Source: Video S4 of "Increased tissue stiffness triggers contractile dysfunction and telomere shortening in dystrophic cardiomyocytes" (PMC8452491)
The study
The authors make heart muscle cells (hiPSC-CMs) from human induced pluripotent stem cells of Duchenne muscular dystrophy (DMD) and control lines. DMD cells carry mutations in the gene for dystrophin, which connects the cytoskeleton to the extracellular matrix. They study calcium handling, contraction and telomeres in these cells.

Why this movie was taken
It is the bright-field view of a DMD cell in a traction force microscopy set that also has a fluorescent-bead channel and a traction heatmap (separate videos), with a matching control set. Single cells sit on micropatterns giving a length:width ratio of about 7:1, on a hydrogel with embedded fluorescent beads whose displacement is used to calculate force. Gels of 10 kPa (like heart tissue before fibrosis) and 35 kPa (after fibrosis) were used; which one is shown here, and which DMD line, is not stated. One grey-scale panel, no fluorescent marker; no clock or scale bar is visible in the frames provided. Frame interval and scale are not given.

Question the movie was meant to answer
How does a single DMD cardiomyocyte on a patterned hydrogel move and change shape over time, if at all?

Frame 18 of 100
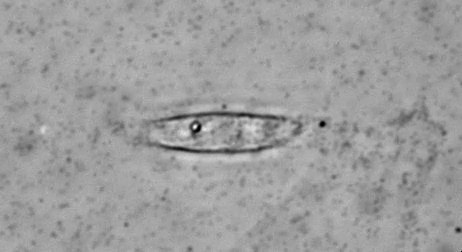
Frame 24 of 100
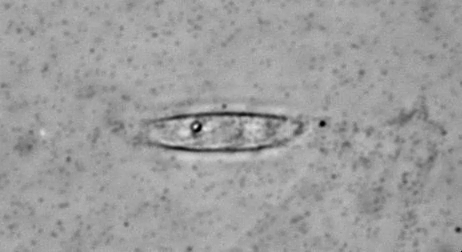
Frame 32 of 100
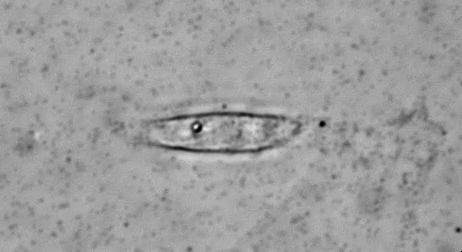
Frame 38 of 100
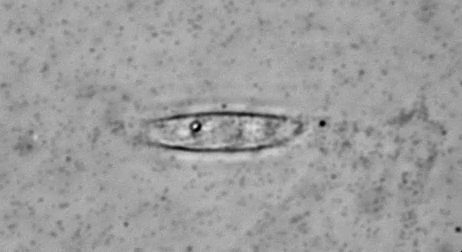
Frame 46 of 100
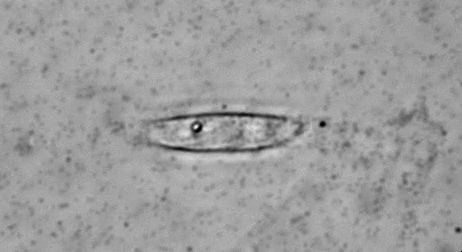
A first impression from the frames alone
Slow traction decay may come from asynchrony between halves, not slow relaxation of each sarcomere. Seen: the far tip is mostly back within about three frames, but the near half keeps its shortening for several more frames with almost no movement of the near tip. Edge length therefore reports relaxation too early. From the companion comparison in the summary: traction halves in about 3-4 frames in this DMD cell and 1.5-2 in the control. Inference: two quick but staggered contractions summed over the cell would look like one slow relaxation, so a whole-cell decay time could be misread as impaired calcium removal or cross-bridge release. Slow release confined to the near half remains possible.

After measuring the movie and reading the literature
Slow local release, not staggering, prolongs this beat
In one dystrophic heart cell, one half contracts and relaxes before the other on every beat, but this stagger explains only a minor part of the slow relaxation, because the late part of the cell itself lets go slowly.

Untested first: there is no calcium or sarcomere signal and only one dystrophic and one control cell, so the cause and any link to dystrophin remain open.

The first reader saw the far tip return early while the near half stayed short, and proposed that two quick, staggered contractions sum to one falsely slow relaxation.

The observation holds. In brightfield the near half peaks after the far half in 5 of 5 beats, and the far half is then pulled longer than at rest in 5 of 5. The near half needs 2.4-3.7 frames to half-recover; tip-to-tip length needs 1.0-1.85 from an earlier peak, so edge length misses the late tension. Separately recorded beads show the same order in 6 of 6 beats, and in traction the middle patch starts about one frame after the right patch in 5 of 5. The control's two traction poles move together, though its brightfield shows a weak lag in 5 of 7 beats.

The interpretation does not hold as the main cause. If stagger made the decay slow, each patch should relax quickly. The middle patch alone takes 3.1-4.15 frames to halve, above all six control beats (1.4-1.85). A finer stagger within it is not the answer: small bins in the patch each take about 3.75 frames against 1.8 in control. Aligning the patches leaves about 3.1 frames, and imposing this cell's lags on the control waveform gives about 1.9-2.0. Stagger explains 8-27% of the excess by point estimate, with intervals reaching 43-50%.

Against a cell-wide defect: some bead positions relax nearly like control, and late decay in the left and right patches is close to control. The slow release is therefore local. Coupling to the stretched far half could contribute and is not separated here.

Colour-floor tests and beads argue against a display effect. Scaled to 1 Hz pacing (Fig 3A), the cell is still about 1.8 times slower; frame rate is not stated.

The paper reports lower relaxation velocity on 35 kPa and longer Fura-2 transients, but its example dystrophic trace shows no obvious slow decay, and CONTRAX found shorter contractions in dystrophic cells. This cell may not be typical. Sarcomere tug-of-war on stiff gels is known and largely random; the fixed half-cell order is what remains new, in one cell.

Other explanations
1. Staggered quick contractions sum to a slow decay (first reader): about 10% as main cause. Against: slow single patches in 5 of 5 beats and slow single bins; lags alone give 1.9-2.0 of about 3.4 frames. Its named refuter, equally slow decay under both halves, is only partly met: both exceed control in the heatmap, unequally.
2. Passive tail (gel or stretched far half recoiling): about 10%. Against: control gel returns fast. Not excluded: part of the late near-half signal could be coupling to the stretched far half; no test here separates them.
3. Heatmap floor or saturation: unlikely. Floors 0.1, 0.3, 0.5 keep DMD slower (3.1 vs 1.45; 3.25 vs 1.15; 2.05 vs 0.85), and beads agree.
4. Different frame rate: beats last about 15 frames in DMD and 13 in control. If both are paced at 1 Hz (Fig 3A) DMD stays about 1.8 times slower; frame rate is not stated.
5. Slowly spreading activation sets the order: untestable without calcium.

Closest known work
Nearest: PMC13574337 (passages read). hiPSC-CMs on micropatterned gels; sarcomeres lose synchrony on stiff gels, compete in a tug-of-war and over-extend while averages stay smooth. Same: coupled pieces, one stretched past rest by others. Differs: single sarcomeres, no dystrophin mutation in the passages, largely random from beat to beat. Left as new: a fixed half-cell order in 5 of 5 beats, with one zone that releases slowly, in one dystrophic cell.
PMC11208611 CONTRAX (passages read): same kind of platform; DMD on 35 kPa loses force and 'synchronicity' (used in the passages about following 1 Hz pacing), and contraction duration falls, opposite to this cell.
PMC8933505 (searched within): DMD cells and speed traces; passages give no split by cell half.
PMC9676373 (not opened; abstract opening only): calcium handling and substrate stiffness without dystrophin.

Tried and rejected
Stagger between patches as main cause: rejected. Stagger hidden inside the middle patch: tested by small bins and rejected as main cause. Whole-frame difference: too noisy to show beats. First windows missed the upper DMD cell; redone, same conclusion. One control lag of -13 frames is the script catching the previous beat. First brightfield frame differs from the rest in both brightfield movies and was not in the analysed beats. Tip-to-tip decay rate itself is only slightly longer than control (1.0-1.85 vs 0.9-1.9 frames overlap), so the edge-length effect is mainly early timing. Calcium and more cells: not testable.

